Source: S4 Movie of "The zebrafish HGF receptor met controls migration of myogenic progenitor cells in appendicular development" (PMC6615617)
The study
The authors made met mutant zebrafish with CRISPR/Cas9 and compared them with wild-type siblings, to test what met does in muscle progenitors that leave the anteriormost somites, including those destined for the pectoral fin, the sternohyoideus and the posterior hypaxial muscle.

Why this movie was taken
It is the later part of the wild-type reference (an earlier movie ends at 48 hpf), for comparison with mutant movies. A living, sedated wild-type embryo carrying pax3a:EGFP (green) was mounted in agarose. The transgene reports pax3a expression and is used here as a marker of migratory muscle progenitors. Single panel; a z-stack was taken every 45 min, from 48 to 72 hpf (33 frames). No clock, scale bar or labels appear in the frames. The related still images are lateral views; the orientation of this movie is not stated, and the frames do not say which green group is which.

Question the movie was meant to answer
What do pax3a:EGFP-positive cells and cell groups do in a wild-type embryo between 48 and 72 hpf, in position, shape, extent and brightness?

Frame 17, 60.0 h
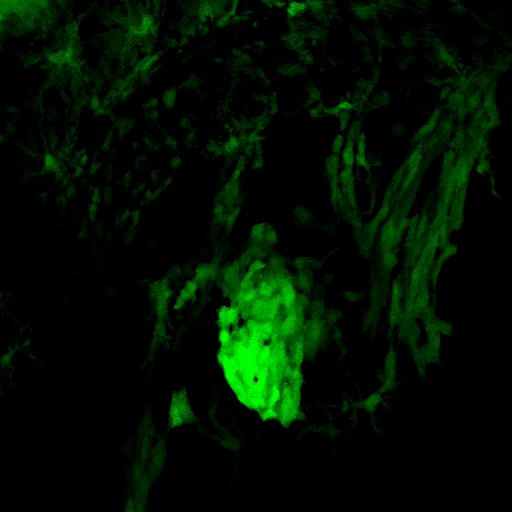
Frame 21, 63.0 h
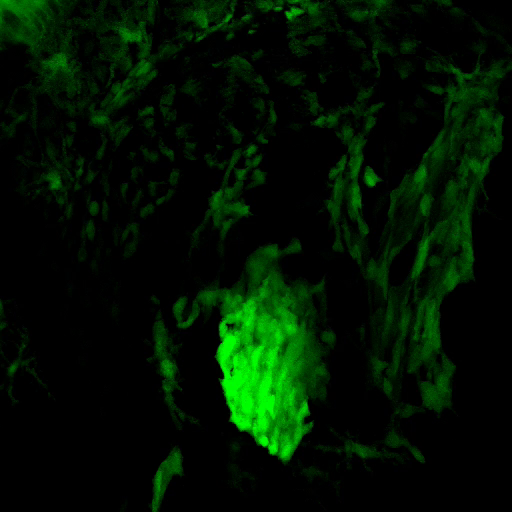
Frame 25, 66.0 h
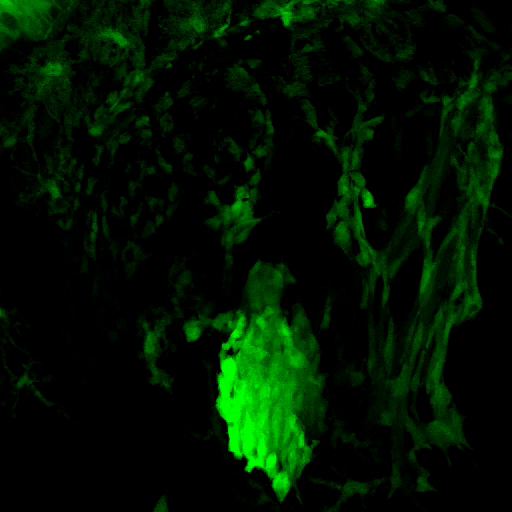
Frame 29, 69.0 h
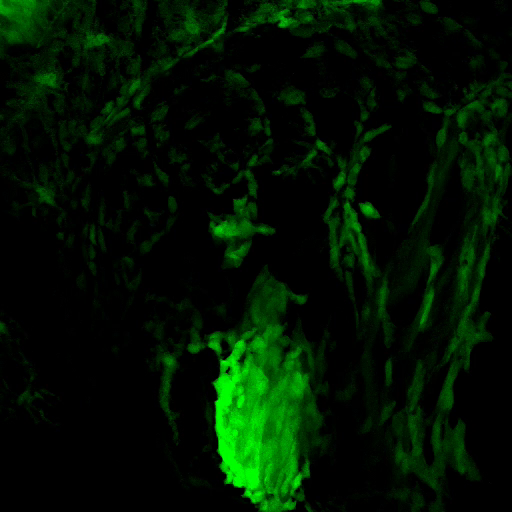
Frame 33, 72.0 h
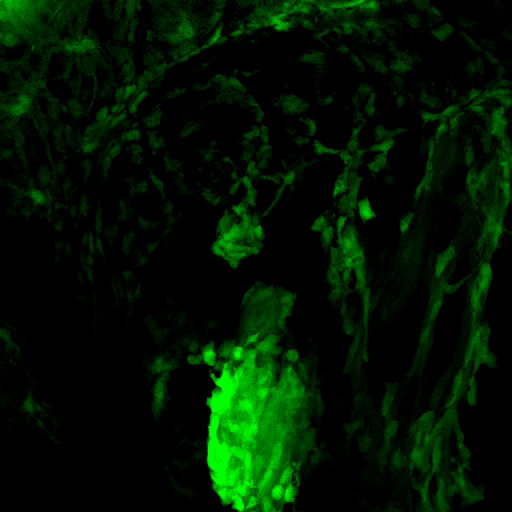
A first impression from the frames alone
The hypaxial sheet separates into faint broad strands and slender, brighter cells along them. Seen: a fairly even sheet becomes a mosaic, with broad, very faint, lengthwise-striped strands still above background and thin cells along them that stay clearly brighter, strongest at 66 to 72 h. Inference: differentiated fibres may dilute or lose the reporter while neighbouring cells retain pax3a activity, so a reserve progenitor population may be set aside during growth. Depth and stable EGFP are alternatives.

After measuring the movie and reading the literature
Body-wall muscle sheet sorts into dim and bright
In one normal zebrafish embryo, an even sheet of muscle-forming cells behind the fin turns between about two and a half and three days into dim, broad, fibre-like strands with brighter thin cells beside them, most simply because the first fibres lose or dilute the marker earlier than their neighbours.

The tests that would settle this cannot be run here: there is no fibre or progenitor label and no depth, and only one wild-type embryo covers these hours. The one bright cell I could follow closely argues against a stable reserve.

What is seen is sound. The sheet behind the fin, which matches the group the authors label posterior hypaxial muscle, is nearly even at 48 to 54 h. It becomes striped and then, by 63 to 72 h, a mosaic of broad faint strands and thin bright cells, which also sit at the dorsal end, posterior margin and ventral tip. Pixels below 25 grey levels rise from 7% to 17% and 36% of the sheet at 48, 60 and 72 h, while the brightest 5% do not fall. The one strand I measured dims in its upper part from about 31 to 7-9 over 6 h; its lower part was already dim. The neighbouring column brightens and total sheet signal rises, so this is not bleaching. The change starts earlier and is more gradual than first described.

The simplest biology is ordinary muscle formation out of step. The group already expresses myoD and myogenin at 48 hpf, and at 4 dpf it consists of long parallel mylz2-positive fibres. Fibres that switch off or dilute the reporter would look like the dim strands, as pax7a:GFP does in wound fibres. At one level the strand lost over half its summed signal without widening, so sideways spreading is not enough; lengthening, thickening and decay remain.

The reserve-cell inference is weaker. In the central column a bright spindle peaks at 106-120 in frames 29-30 and by frame 33 is longer and paler, at 42-72, though the cell above it stays at 66-83. Some bright cells may therefore just be the next to differentiate. Brightness may also be old EGFP, since the source figure marks no pax3a transcript in this muscle at 48 hpf. Dim edges are slightly softer than bright ones, 5 against 4 px, so a small depth effect is not excluded.

The mutant movie shows a weaker, later version, log spread 0.38 to 0.50, in one embryo. The two earlier movies end unsplit.

The paper does not mention this, and no figure shows the reporter after 48 hpf. Related progenitor pools are known in trunk and pectoral fin. What remains new is the live timing and layout in this muscle: a new case of a known kind.

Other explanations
1. Reserve progenitors set aside (the first reader's inference): about 30%, untested. For: thin bright cells persist beside, at the ends and at the tip of the muscle; at least one sends a side process across a gap (frames 31-33); the cell above the fading spindle stays bright. Against: the followed spindle paled and lengthened; nothing shows progenitor identity.
2. Depth or shading as main cause: about 10%. For: projections; dim edges 5 px against 4 px. Against: the small difference is also what weak signal would give; fine stripes stay visible; bright cells abut the strands; nearby groups brighten.
3. Bleaching, gain or display change: under 3%; frame mean and total sheet signal rise.
4. Most bright cells are other pax3a-positive types (such as pigment lineage) on the muscle: about 10%; likelier for a few. For: stellate cells migrate nearby. Against: most are spindle-shaped, aligned and continuous with the sheet.
5. Dilution by growth versus switch-off plus decay: not separable. Lateral widening does not explain the loss at the one level measured; lengthening and thickening could.

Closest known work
PMC4920144 (passages opened) is nearest: in larval zebrafish somite muscle, bright pax7-reporter cells form weakly labelled fibres and pax7a:GFP fades in them, apparently by dilution. Same logic; other gene, muscle and a wound setting.
PMC3695967 (passages opened): pectoral fin muscle, also of migratory origin, keeps about 13 Pax7-positive cells at 2 and 3 dpf. Fixed tissue, another muscle.
PMC6632013 (review, passages opened): external cell layer as growth reserve, and reported deep pax3a-positive cells in the trunk myotome. Axial muscle.
PMC4548158 (passages opened): pax7a:eGFP muscle-resident cells after injury.
What is left as new: only the live timing and layout (about 60-72 hpf) in the posterior hypaxial muscle. Searches 15, 16, 20, 23, 24, 30, 31 found no such description; older work on migratory precursors is not all in the open collection.

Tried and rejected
Bleaching, gain, saturation, repeated frames: rejected. A two-population test was not informative, since the forced fit finds a dim class even at frame 17. Edge sharpness as a depth test: 5 against 4 px, slightly against me and not decisive. Stability of bright cells: the followed spindle paled, which lowered the reserve reading. At 45 min per frame cells touch and exchange places, so a full cell census by fate was not possible. Automated cross-sections failed at frames 22-24 and 32, so only frames 25-31 are used. The sternohyoideus has dim strands beside one brighter cell but leaves the frame. The fin has paler striped muscle with bright cells at its edges, but it saturates and two layers overlap. A mutant delay is only a lead: one embryo, other brightness and view.

